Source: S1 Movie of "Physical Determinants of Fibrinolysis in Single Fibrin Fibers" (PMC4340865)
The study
The authors polymerize purified human fibrinogen with human thrombin on a micropatterned surface, so that individual fibrin fibers hang between transparent ridges (10 µm high, 20 µm apart). They then add plasmin, the enzyme that digests fibrin, and watch single fibers by light microscopy. There are no cells.

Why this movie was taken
It is an example of one suspended fiber treated with 6.0 U/mL plasmin, the highest dose used. The fiber is labeled with 20 nm red fluorescent beads, shown here in grey; brightness reports bead label, not enzyme activity. Single panel, inverted microscope, epi-fluorescence, 100x oil objective. The printed clock shows real time, apparently min:s, from 00:00 to 03:58; playback is sped up 4x. Scale bar 5 µm. The thrombin dose for this fiber is not stated (1.1 U/mL was usual), nor is the delay between plasmin addition and 00:00. The ridges are not labeled in the frames.

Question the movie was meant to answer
What, if anything, happens to the form and position of a single suspended fibrin fiber during exposure to plasmin, and when?

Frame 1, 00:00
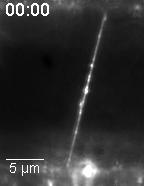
A single fibrin fiber spans the gap as a straight strand about 20 µm long, matching the ridge spacing, so the hazy, bead-speckled zones at its two ends are probably the ridges that anchor it. Thrombin made this fiber by clipping fibrinopeptides from fibrinogen; the resulting monomers assemble half-staggered into protofibrils, which bundle laterally into a fiber. In a clot, such fibers form the load-bearing scaffold until plasmin, normally generated from plasminogen on fibrin itself, cuts the chains, notably in the coiled-coil connectors between the molecules' globular regions. Here plasmin is supplied already active, so the movie isolates digestion from activation.

The experiment asks how one fiber gives way: by thinning, lengthening and sagging, or by being severed across, and whether its halves then recoil. Other work indicates that fibrin fibers polymerize under built-in tension, so cuts could release stored strain or let the fiber stretch.

At 00:00 the fiber is continuous and shows no slack, consistent with tension, though a straight line cannot measure it. The brighter spots along its middle are probably bead clusters rather than sites of attack. Plasmin may already be cutting bonds, since its addition time is unknown, but no gross structural failure is visible.

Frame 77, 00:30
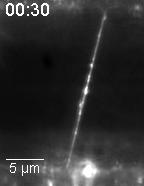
The fiber holds its form through this first half-minute: it stays continuous, straight and attached at both ends, and the bead clusters along it keep their order and, within visible precision, their spacing. Those clusters act as built-in strain markers, so their steady spacing argues against any large local stretching or slipping between them so far.

This does not mean that plasmin is idle. A fiber contains many protofibrils in parallel, so scattered cuts in some of them can leave enough intact to carry the load. If the fiber was built under tension, it could also lengthen slightly at rest and still look straight, because stored strain would be used up before slack appeared. Alternatively, little enzyme may have reached or bound the fiber yet. The movie cannot separate these, since bead label does not report cleavage and modest thinning could fall below optical resolution.

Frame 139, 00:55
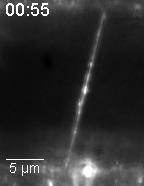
The fiber is still bearing whatever load it carries, but it no longer stays quite in place: between 00:30 and 00:55 the whole strand drifts sideways by a little over 0.1 µm and gradually softens. It remains continuous, straight and joined to both ridges, with no gap, frayed strand or sideways bow, and the bead clusters keep their order and nearly their spacing. There is still no clear sign of a weakened segment stretching while its neighbours shorten.

The strand ends this interval roughly 40% broader in outline, over its whole length. The ridge features nearly keep their sharpness and stay put, so a simple focus drift is a doubtful explanation; the fiber itself has probably moved along the viewing axis as well as sideways. Its visible ends move with the rest, which is unlike a sag between fixed ends. A shift in or near the attachments, or gentle flow on a strand losing a little tension, could do this. The softening is not evidence of swelling or digestion.

If plasmin is cutting, the damage is probably still spread among parallel protofibrils, with enough intact connections to keep the fiber straight.

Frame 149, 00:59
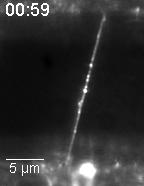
The fiber keeps its form: about a minute into the recording it is still one continuous, straight strand held at both ridges. It briefly blurs into a broad band and then sharpens into a thin line within about three seconds. Digested fibrin would not re-bundle that fast, and the ridge features change sharpness too, so this is refocusing.

The refocusing also bears on the softening seen at 00:55. As the focus passes back through the plane where the ridges look as they did at 00:00, the fiber is still broader than it was then, and it comes into focus only in a different plane, about 0.1 µm to the side of where it began. The fiber has therefore probably shifted slightly relative to the ridges, rather than the focus drifting away from it. Whether early loss of tension, a yielding attachment or flow moved it cannot be told.

The sharper view resolves the bead clusters as separate points. They keep their order and their spacing to within the focus error, and no gap, frayed strand or sideways bow appears. Enough protofibrils still connect the ridges to keep the fiber straight; plasmin may be cutting within the bundle without yet producing visible slack.

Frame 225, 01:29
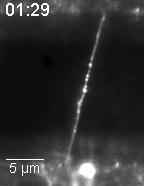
The fiber shows its first local change of form while remaining unbroken: a small bend develops just below the brightest bead cluster. At 00:59 a bead cluster there sat slightly to one side of a nearly straight strand. From about 01:14 the strand increasingly turns a corner through that cluster, and the bend is clear by 01:29. The rest of the fiber stays sharp, so refocusing alone does not explain it.

A uniform strand pulled only from its ends should stay straight, so the bend suggests uneven mechanics. Plasmin has possibly cut protofibrils on one side of the bundle, shifting the load onto those that remain. Local slack, or flow pushing a loosening fiber, could also contribute. The mid-fiber clusters shift sideways by only about 0.1 µm, and their spacing is nearly unchanged, so major lengthening is not evident. Both ends remain attached. The bend is a candidate weak point, but not proof of cleavage there.

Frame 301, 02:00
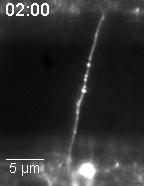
The fiber now begins to lose its straight course between the ridges, though it remains continuous and attached at both ends. It starts to swing at about 01:44: its middle moves out by roughly 0.15 µm by 01:47, returns by 01:54, and then moves out again in small back-and-forth steps. By 02:00 the cluster nearest the upper ridge lies about 0.2 µm from its 01:29 position, while the strand near the lower ridge leans about 0.1 µm the other way. The older bend persists and opens slightly, to about 15°, within a shallow bow spread along the fiber.

A fiber kept taut would resist such swings, so they suggest falling tension. Plasmin has probably cut enough parallel protofibrils for the remaining ones to stretch, using up the built-in strain until slack appears; weak flow may then move the softened strand. The bead-marked stretch has grown by about 1%, while the lowest stretch beside its ridge has shortened slightly, so the path between the ridges is longer by well under 1%. That is what a partly relaxed bundle might do: its weakened part lengthens as a neighbour recoils. A slight shift at an anchor could also contribute, and the bow does not single out the bend as a site of failure.

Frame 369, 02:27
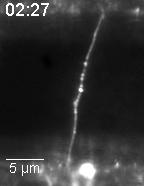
The fiber keeps losing tension and its bow deepens, while it stays continuous and attached at both ridges. Its middle and the bend move outward by about 0.3 µm by 02:15, fall back by about 0.15 µm at 02:17 and recover only partly. The cluster nearest the upper ridge keeps advancing, to about 0.4 µm beyond its 02:00 position, and the strand near the lower ridge returns nearly to where it was. The strand at the bend now sits roughly 0.7 µm off the straight line between the anchors. The ridge features stay put, so the fiber itself is moving.

The bead-marked stretch grows by about another 1%, and the extra length of the whole path is still about 1% or less. Plasmin has probably cut enough parallel protofibrils for the rest to lengthen, and stored strain that once took up such small changes now seems largely spent. The net displacement stays to one side and partly reverses, so gentle flow may be pushing the slackening fiber.

The bend is also opening: the strand now turns there by about 18°, up from about 15° at 02:00. That keeps it a candidate for a locally weakened or more flexible spot, although a kink that tension had been holding nearly straight would open in the same way as tension falls.

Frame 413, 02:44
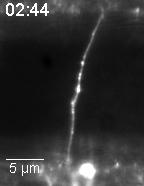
The fiber is now loose enough to swing by several tenths of a micrometer, yet it still connects both ridges without a gap. Its middle moves out by roughly 0.3 µm around 02:33, returns almost fully by 02:36, then swings out again by 02:38 and stays there. The cluster nearest the upper ridge barely takes part in the return. By 02:44 the bend lies about 1.2 µm off the line between the anchors. The ridge features stay put, so the fiber itself is moving.

The near-complete return means that not every outward step is new, permanent lengthening. Weak, fluctuating flow probably pushes a compliant fiber, and residual elasticity may pull it back; a slack strand could also swing partly along the viewing axis. Plasmin remains the likely cause of the growing compliance, through cuts spread among parallel protofibrils.

The bow still needs only about 1% extra length. The bead-marked stretch has grown by about 3% since 01:15, with gains in several intervals, so no single gap is visibly giving way. The bend opens a little further, to about 20°, so the strand folds more easily there than between its neighbouring clusters.

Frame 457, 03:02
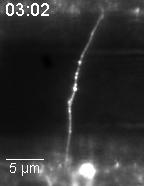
The fiber is still slackening and swinging, and it reaches its largest sideways displacement so far while remaining unbroken. It hardly moves until 02:50, drifts outward by 02:53 and returns by 02:56, then moves about 0.4 µm outward by 03:02. The bend now lies roughly 1.5 µm off the line between the anchors, which needs about 2% extra length. Because the fiber has reversed such excursions before, part of this last one may be reversible flow-driven swing on top of growing slack.

The bead clusters move together, and the upper ones shift about 0.1 µm toward the upper ridge, as expected of a strand pivoting there. The stretch they mark is now 3–4% longer than at 01:15, while the stretch between the lowest cluster and its ridge is no longer than it was then. The slack therefore seems to come from lengthening spread along the bundle, as surviving protofibrils stretch or slide, rather than from fiber paid out at the lower ridge. The visible strand beside that ridge still swings by 0.1–0.2 µm, so some give at that attachment is possible.

The bend has opened to about 23°, and remains the sharpest turn in the strand.

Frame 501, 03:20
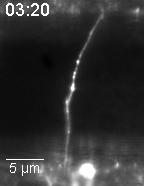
The fiber keeps slackening without breaking, and its outward movement now comes as a slow creep with small steps. It moves roughly 0.15 µm outward between 03:02 and 03:09, nearly pauses, then advances again, mostly after 03:17, to end almost 0.4 µm beyond its 03:02 position. The bend now lies about 1.9 µm off the line between the anchors, which needs roughly 2–3% extra length. The fiber does not return from its 03:02 position, so that excursion was probably mostly new slack rather than a passing swing.

The strand around and below the bend blurs from about 03:06, most clearly near 03:11 and again at 03:17, then sharpens, while the upper strand stays fairly crisp. A whole-field focus shift would not do this; that segment probably swings along the viewing axis or moves during the exposure, so true slack may exceed what is visible. Plasmin has probably left this bundle too loose to resist weak flow.

The bead-marked stretch is now about 5% longer than at 01:15, in gains shared by several intervals, and the bend has opened slightly further, to about 24°. Both attachments hold and no gap appears, so no cut site is apparent.

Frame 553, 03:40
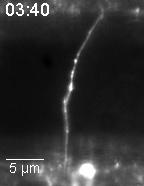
The fiber is still slackening and unbroken, but its lower half now wavers as it loosens. The bend moves outward slightly by 03:26, falls back by about 0.1 µm by 03:30, goes out again by 03:34, partly returns, and ends about 0.2 µm farther out at 03:40. The bead cluster nearest the upper ridge advances about 0.3 µm with little reversal. Weak flow or thermal motion on a compliant strand probably causes the wavering, while the net advance fits new slack. Uneven sharpness along the strand at 03:30 suggests it also tilts along the viewing axis.

The bend now lies about 2.2 µm off the line between the anchors, requiring roughly 3–4% extra length. The bead-marked stretch is 5–6% longer than at 01:15, and the stretch from it toward the upper ridge has lengthened similarly, whereas the lowest stretch has not. Plasmin has probably cut protofibrils along much of the bundle, so that the survivors stretch or slide and the whole relaxes while still holding.

The bend has opened to about 26°, roughly two and a half times its angle before 01:15. It folds with the growing slack, which fits a flexible spot or a built-in kink, but it does not come apart.

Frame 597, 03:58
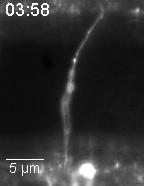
The fiber ends the recording slack and unbroken, with its looseness now showing mainly along the viewing axis. The stretch from the mid-fiber clusters down past the bend begins to blur at about 03:43, blurs strongly by 03:49, partly sharpens by 03:52, then blurs most strongly by 03:58, while the uppermost strand and ridge features change far less. The brightest cluster turns into a ring and the strand below gains paired edges; these are defocus patterns, not swelling or splitting into two strands. They favor axial displacement over motion blur, which I had left open at 03:20, and make the roughly 3–4% extra length a minimum.

Sideways, the cluster nearest the upper ridge and the bend each advance only about 0.1–0.2 µm, and both ends remain attached. Weak flow probably swings the compliant strand in and out of focus. Plasmin has probably relaxed the bundle by scattered cuts, leaving enough connections to span the gap. Over the movie, then, the fiber kinks from about 01:14, swings from about 01:44, carries a lasting and deepening bow from about 02:00, and is not severed by 03:58.

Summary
A fibrin fiber carries load through many parallel protofibrils. Plasmin cuts their molecules one by one, so damage can build up before the bundle fails. This fiber stayed straight through 00:59, although from about 00:25 to 00:55 the whole strand shifted by 0.1–0.2 µm and moved out of focus while the ridge features hardly changed. A small bend developed beside an off-axis bead cluster from 01:14 and was clear by 01:29. The strand began to swing at about 01:44 and kept a bow from about 02:00, then slackened with partial returns at 02:17, 02:36 and 02:56. The bend lay about 0.7 µm off the anchor line at 02:27, 1.5 µm at 03:02 and 2.2 µm by 03:40, and it opened from about 10° to 26°. By 03:58 the strand had also moved out of focus along the viewing axis, still unbroken and attached.

From about 01:25 the bead clusters spread apart, by about 1.5% at 02:00, 3–4% at 03:02 and 5–6% at 03:40, with gains in several intervals and none in the stretch beside the lower ridge. Lengthening spread along the bundle therefore explains the slack. Plasmin probably relaxed the tension by scattered cuts. Fibrin fibers have been estimated to be stretched about 23% beyond their equilibrium length (PMC10081780); if this one was too, its resting length must have grown by far more than the slack that shows.

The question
The fiber loses its straight form and moves sideways, without being severed or visibly detaching. Frames 00:00 and 00:59 show it straight; the local bend appears from 01:14 to 01:29; swings start near 01:44; the lasting bow starts near 02:00 and deepens through 02:27 and 03:02; 03:58 shows a slack, partly defocused strand. The movie answers clearly what happens to form and position, and when on its own clock. It answers only partly how plasmin acts: the delay after plasmin addition is unknown, no untreated fiber is shown, bead label does not report cleavage, and flow may contribute to the movement. Two companion fibers at 1.0 and 0.6 U/mL also go slack unbroken, with clear bowing only at about 5 and 8–9 min on their own clocks. That order fits enzyme-paced relaxation, but it is one fiber per dose with unknown start times. The beads may matter too: in other work, heavy labeling with 20 nm beads left more fibers uncut (PMC10081780). The movie cannot show whether this fiber would later be cut through.

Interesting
1. The fiber lengthens along much of its span, by 5–6% between its outer mid-fiber clusters from 01:15 to 03:40. Around 01:30–02:00 the lowest stretch shortens slightly as the marked stretch grows, as if a weakened part lengthened while a neighbour recoiled. Surviving protofibrils could be stretching or sliding as others are cut. Confidence in the lengthening is good, in the recoil lower. Three-dimensional bead tracking with and without plasmin would test it.

2. The bend opens steadily as slack grows, while the strand is never severed there. It may be a spot softened by cuts, or a built-in irregularity, such as a side branch, that tension had held nearly straight. I am confident that it opens, not of why. Moving flexible ridges closer together without plasmin, then imaging the same fiber by electron microscopy, would help separate these.

3. The fiber swings out and partly returns while its slack grows. This suggests residual elasticity in a strand soft enough for weak flow to move. I am confident of the reversals, less so of their cause. Tracer beads would show flow, and pulling the fiber with an AFM tip during digestion would measure its remaining tension and stiffness.

